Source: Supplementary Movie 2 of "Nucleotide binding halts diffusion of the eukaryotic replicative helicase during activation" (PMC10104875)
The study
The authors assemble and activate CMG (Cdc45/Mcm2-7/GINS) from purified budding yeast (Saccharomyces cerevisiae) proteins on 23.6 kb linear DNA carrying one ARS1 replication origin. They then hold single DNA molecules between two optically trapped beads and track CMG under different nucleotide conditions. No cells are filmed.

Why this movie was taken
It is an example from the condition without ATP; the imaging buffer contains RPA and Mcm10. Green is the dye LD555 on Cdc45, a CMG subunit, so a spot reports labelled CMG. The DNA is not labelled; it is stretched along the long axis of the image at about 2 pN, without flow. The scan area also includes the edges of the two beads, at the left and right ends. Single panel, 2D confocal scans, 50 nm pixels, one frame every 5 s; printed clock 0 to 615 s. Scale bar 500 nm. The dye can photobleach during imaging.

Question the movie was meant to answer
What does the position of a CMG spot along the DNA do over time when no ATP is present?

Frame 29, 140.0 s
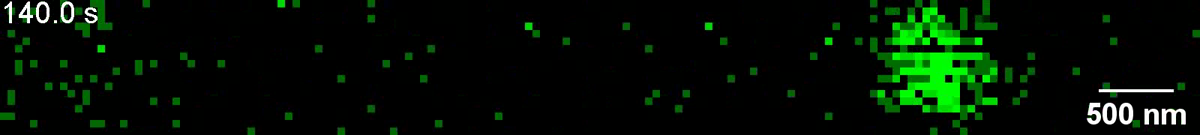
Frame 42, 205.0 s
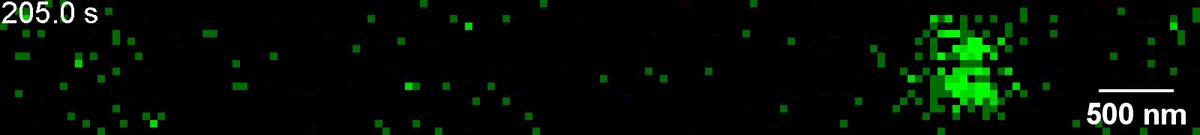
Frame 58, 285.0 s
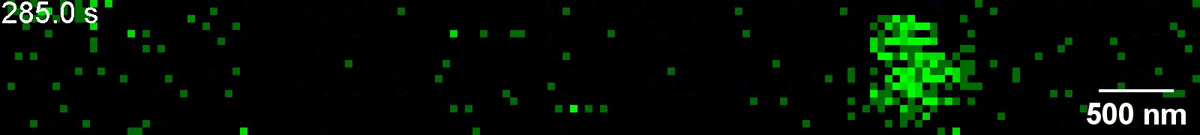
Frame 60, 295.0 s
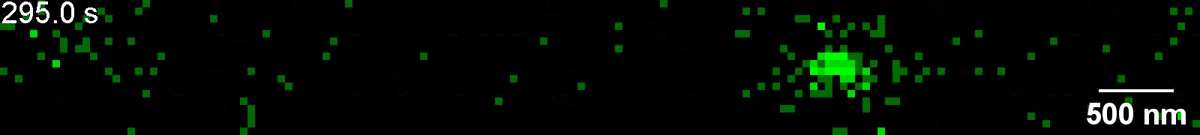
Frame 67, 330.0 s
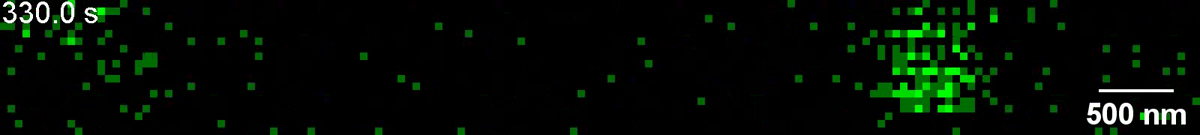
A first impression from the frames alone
CMG starts sliding in the same 5 s interval in which the spot loses about half its Cdc45 light. Frames: the spot holds one site to within about 100 nm for 200 s. Between 200 and 205 s it shifts about 220 nm, its light falls to roughly half, and neither change reverses. From then on it wanders hundreds of nm in both directions. Inference: two labelled complexes, possibly a head-to-head CMG pair, were immobile together, and the survivor became mobile when its partner left. Immobility would then be a property of the pair and not of the nucleotide state. Rivals are a coincidental bleach, one complex slipping from melted DNA onto duplex, loss of residual nucleotide, or photodamage that both bleached a dye and loosened the ring. This is one event in one molecule.

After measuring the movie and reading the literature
Helicase spot starts sliding as it dims
In one molecule without ATP, a helicase spot sat still on DNA for about 200 seconds, then began to wander within about one 5-second frame of losing nearly half its light; whether a partner complex left, and whether that caused the movement, is untested.

The tests that would decide this claim, many no-ATP traces scored for motion onset against intensity steps and for mobility by dye number, cannot be run here. There is one event, in one molecule, in the only no-ATP movie.

That event is real. The Cdc45 spot keeps to a nearly fixed line with 20 nm scatter through frame 41, then lies 202 nm away in frame 42, ten SD. Rows within each scan place frame 41 wholly at the old site and frame 42 wholly at the new one. It then wanders with D about 0.013 kbp2/s, and no resampling of its later steps gives 200 s of stillness. Light falls from about 260 to 144 photons in one step, best placed after frame 41 but possibly a frame later, and stays level until loss at 595 s. The first excursion reverses by 220-225 s; the lasting departure starts at 235 s. Dimness and mobility persist.

Two labels becoming one is the simplest reading of the light: the dim level and step fit the paper's single-dye calibration on instrument 2, though the instrument is inferred. Against this, brightness is not a clean count: Movie 3 brightens on splitting and a Movie 1 spot dims by about a third without wandering.

Cause is untested. Two live dyes with a 141 s lifetime give about a 7% chance of a bleach in any 5 s, and this event was selected because the changes coincide. A bleach should usually truncate a scan; four of five complete losses do, the 200 s step does not, favouring release in the dark only two- to threefold. If frame 42 was still bright, the pair itself moved and the idea fails.

Against a general rule that pairs are immobile, the same laboratory found one-MCM and two-MCM foci equally mobile, and another saw MCM double hexamers switch to sliding. Those lack Cdc45 and GINS, so they do not settle it for CMG.

The paper uses the movie as an example of diffusion. Fig. 2c already shows other traces that start static and later move; its model has two fixed populations. No panel I viewed relates motion to dye number or intensity steps, and seven searches found no such link. What is left as new is the timing link in one molecule. It is a cheap question for the authors' 36 no-ATP traces, not a finding.

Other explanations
Percentages continue from (a) 30% and (b) 40%; each rests on this 1 event.
(c) Photodamage that bleached a dye and loosened the ring, about 8%. For: explains simultaneity. Against, weakly: displacement fell in the dark between scans and no in-scan cut of light is seen.
(d) One complex changed state (melted/ssDNA to duplex, or loss of residual nucleotide) and its dye's brightness changed too, about 10%. For: needs only one complex; brightness does vary with context in Movies 1 and 3; the paper assigns static no-ATP CMG to ssDNA and diffusive to dsDNA. Against: levels near one and two dyes; no brightening back. The same change with an unrelated bleach belongs to (b).
(e) Two unrelated complexes in one spot, the static one lost while the other was mobile, about 5%. Against: a mobile one would have shifted or broadened the spot before 200 s; neither happened.
(f) The whole pair began moving and one dye bleached a frame later, about 5%. Frame 42 is already displaced with intermediate light, only 0.9 log units from 'still bright'. This would refute pair-immobility.
(g) Focus, stage or DNA slip, about 2%. Against: position returns to the old site, width and transverse position are constant, light stays low.

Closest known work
Nearest: PMC10104875 (source, opened): same data; diffusion without ATP and, in Fig. 2c, static-then-mobile traces. What is left as new: only the timing link between dimming and motion onset, in 1 molecule.
PMC7998030 (Sanchez 2021, opened): same lab and method; one- and two-MCM foci have indistinguishable diffusion (0.006 +/- 0.002 and 0.004 +/- 0.001 kbp2/s). Shows ORC traces 'static and then diffusive'. Differs: MCM without Cdc45/GINS, compared across foci, not within a molecule at loss. It speaks against a general pair-immobility rule.
PMC8961423 (Cell Rep 2022, opened): a subset of MCM double hexamers at 0.5 M NaCl switches to diffusion, so pairs can slide. Differs: MCM, high salt; no linked loss in the passages read.
PMC10593741 (Nat Commun 2023, opened): nucleosomes constrain MCM; a count of 2 in a spot cannot distinguish a double hexamer from two singles. That caveat applies here.
PMC10756200 and PMC6634965 (not opened, abstract openings only): head-to-head CMGs with ATP.
Seven searches returned no report of CMG becoming mobile on loss of its partner; they match titles and abstracts only.

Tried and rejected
Display clipping as the cause of the step: rejected; clipping makes the step look smaller (raw 1.66, corrected 1.8).
Focus, stage or bead artefact: disfavoured.
Dim-phase pausing as an explanation of the first 200 s: rejected.
Sub-frame timing to separate bleaching from release: only a 2-3 fold preference for release in the dark.
Matching to a Fig. 2c trace by eye: failed.
Movies 1 and 3 as controls: ATP present, so they do not test the claim.
'Neither change reverses': wrong for the first 200 nm shift.
Measurements against the reading: frame 42 has intermediate light; light ratio 1.8, not 2; Movie 3 brightens on splitting and Movie 1 dims by about a third without wandering; one- and two-MCM foci equally mobile; about 7-14% chance coincidence.

